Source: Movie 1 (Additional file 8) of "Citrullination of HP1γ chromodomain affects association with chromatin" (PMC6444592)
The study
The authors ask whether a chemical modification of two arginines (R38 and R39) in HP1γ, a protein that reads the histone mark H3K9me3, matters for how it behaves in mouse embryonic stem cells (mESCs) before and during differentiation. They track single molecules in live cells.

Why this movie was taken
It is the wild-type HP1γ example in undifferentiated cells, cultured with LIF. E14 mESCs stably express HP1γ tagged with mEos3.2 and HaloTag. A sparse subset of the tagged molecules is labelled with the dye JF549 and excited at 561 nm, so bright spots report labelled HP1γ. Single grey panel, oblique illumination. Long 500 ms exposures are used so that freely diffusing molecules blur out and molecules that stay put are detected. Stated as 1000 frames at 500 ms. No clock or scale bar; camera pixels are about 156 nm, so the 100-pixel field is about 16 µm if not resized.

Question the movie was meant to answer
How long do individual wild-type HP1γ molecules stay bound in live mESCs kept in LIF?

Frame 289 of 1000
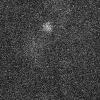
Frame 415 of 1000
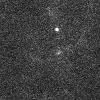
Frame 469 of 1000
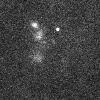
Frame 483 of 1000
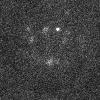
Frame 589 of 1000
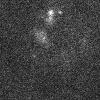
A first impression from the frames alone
One stay is far outside the short-visit distribution, pointing to at least two kinds of hold. Seen: a sharp HP1γ spot occupies one site in every exposure from 331 to 559, about 115 exposures, and is then lost in one step. About 60% of visits last one exposure and nearly 90% last three or fewer. A single exponential fitting the short visits would make such a stay practically impossible, so a separate or very heterogeneous state is needed. Inference: the state could be a dimer gripping two marked tails, a partner-stabilised complex, successive refilling, or an aberrant molecule such as an aggregate. One event cannot give its frequency.

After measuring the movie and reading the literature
One very long HP1γ stay: already-reported stable class
One labelled HP1γ spot really does stay put far longer than almost all others in this cell, but the source paper already reports a brief and a long-lasting hold for this protein, and the mutant movie shows stays of similar length.

The tests that would settle the mechanism cannot be run here: several time-lapse intervals, a binding-dead control and a bleaching measurement. What follows is one event in one nucleus.

The event is real. A sharp HP1γ spot appears within one exposure at frame 331, is present in 115 of 115 kept exposures, and is gone at frame 561. It sits over strong nuclear signal (99th percentile of the median image). It vanishes in one step. However, it is the brightest of 21 sharp tracks, 1.6 times their median. Brightness spreads continuously, as focus depth would produce, so one dye remains likely but is not shown, and the display clips at 255. Transient rises go with blurred neighbours. A 0.26 µm shift at frame 377 is followed by confinement within about 50 nm; chromatin movement and a very fast handover are not separated.

The stay lies far outside the short visits: of 441 tracks, 72% last one exposure, 93% three or fewer, and the next longest are 43 and 12. One rate is rejected even after dropping one- and two-exposure tracks (BIC 288 against 225 for two rates). That rejection is carried by two tracks. Without them, one rate is adequate for tracks of two or more exposures (351 against 354). The reader's inference therefore holds for this movie, but its weight is two molecules. A power law does slightly better here and about equally in the mutant movie, so the form of the distribution is open.

R38/9A in LIF also shows 4 tracks of 53-154 exposures. Three of the four lie off the bright nucleus, so they may be in a neighbouring cell or stuck. They show that long stays are not peculiar to this wild-type cell, but not that chromatin holding is independent of R38 and R39. The two -LIF movies are too dim to be useful negatives.

The source paper already states the conclusion and cites this movie for it. Figure 6 gives WT +LIF residence times of 2.4 s (90.5%) and 28.8 s (9.5%), with two modes chosen by BIC. At 0.5 s per exposure this stay is 57.5 s, two mean lifetimes of the long class, expected for about 14% of such molecules. No third state is needed. My tracks hold fewer intermediate stays than those numbers predict (29 against 253 with four or more exposures), for reasons I did not test. Two-phase release was reported earlier for HP1α on reconstituted chromatin.

Verdict: observation confirmed; interpretation supported, mainly by the paper's own larger data; nothing new beyond the individual track.

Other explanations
1) Broad continuum of affinities rather than two modes (a question of form, compatible with the above): about 30%. For: lower BIC for power law in the main movie. Against: near tie or reversed in the mutant movie (369 vs 371, 208 vs 213 for 2 or 3 or more exposures), and the preference vanishes once the few longest are dropped.
2) Multi-dye particle or aggregate: about 10%. For: brightest of 21 sharp tracks, 1.6 times the median. Against: intensities spread continuously from 950 to 2386, as focus depth would give; next-brightest 2181; loss in one step; not brighter than the bright mutant tracks (2404-2523).
3) Refilling of one site: about 8%. For: 0.26 µm shift at 377 and diffuse neighbours about 345-375. Against: 0 gaps in 115 exposures; 4 other tracks within 3 px against a nuclear average of 4.2, so no hot-spot. Rapid rebinding of the same molecule is not excluded.
4) Stuck dye or a non-chromatin hold: about 15%. For: 3 of 4 long mutant tracks are off the bright nucleus, so long stays do occur away from it; common motion with the concurrent second spot is weak (0.40 in x, 0.21 in y, n=36). Against: this spot is over strong nuclear signal.
5) Tracking or file artefact: under 2%; the spot is visible directly.
6) Dimer on two marked tails, or partner-stabilised complex: a mechanism inside the best reading, not testable here.

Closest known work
PMC6444592 (source, opened): nearest. Same movie and same conclusion of two residence classes. Left over: only that this individual track exists.
PMC4557296 (opened): HP1α on reconstituted H3K9me3 arrays, double-exponential release of 0.25 s and 2.3 s; dimerisation and rebinding lengthen stays. Same two-phase shape; different paralogue, in vitro, much shorter.
PMC11472046 (opened): fission-yeast Swi6/HP1 and Chp2 in live cells, dwell about 2.2 s and 3.85 s, single exponential with bleaching separated by time-lapse intervals. Same kind of measurement; no long second class in the passages read.
PMC2701926 (passages opened): FRAP contrasts exchanging HP1 with stably bound SUV420H2; background only.
PMC5482060 (search listing only): residence estimates in nuclear receptors depend on acquisition settings.

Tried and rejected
My first reading that the spot has typical one-dye brightness: withdrawn, it is the brightest of 21. Agreement of my fitted long time with the paper's 28.8 s: withdrawn, it depends on one track. Dropping the two longest of all 441 tracks, two rates still beat one (878 vs 909), but this disappears once one-exposure tracks are excluded, so detection blips drive it. Independence of long stays from R38/R39: not claimed, since 3 of 4 mutant tracks are off the bright nucleus. Site hot-spot: no excess. Common motion with the second spot: weak. -LIF movies as negatives: rejected for low display contrast. Three exponentials: BIC 937 vs 945 at threshold 45 but 635 vs 634 at 60, not robust.

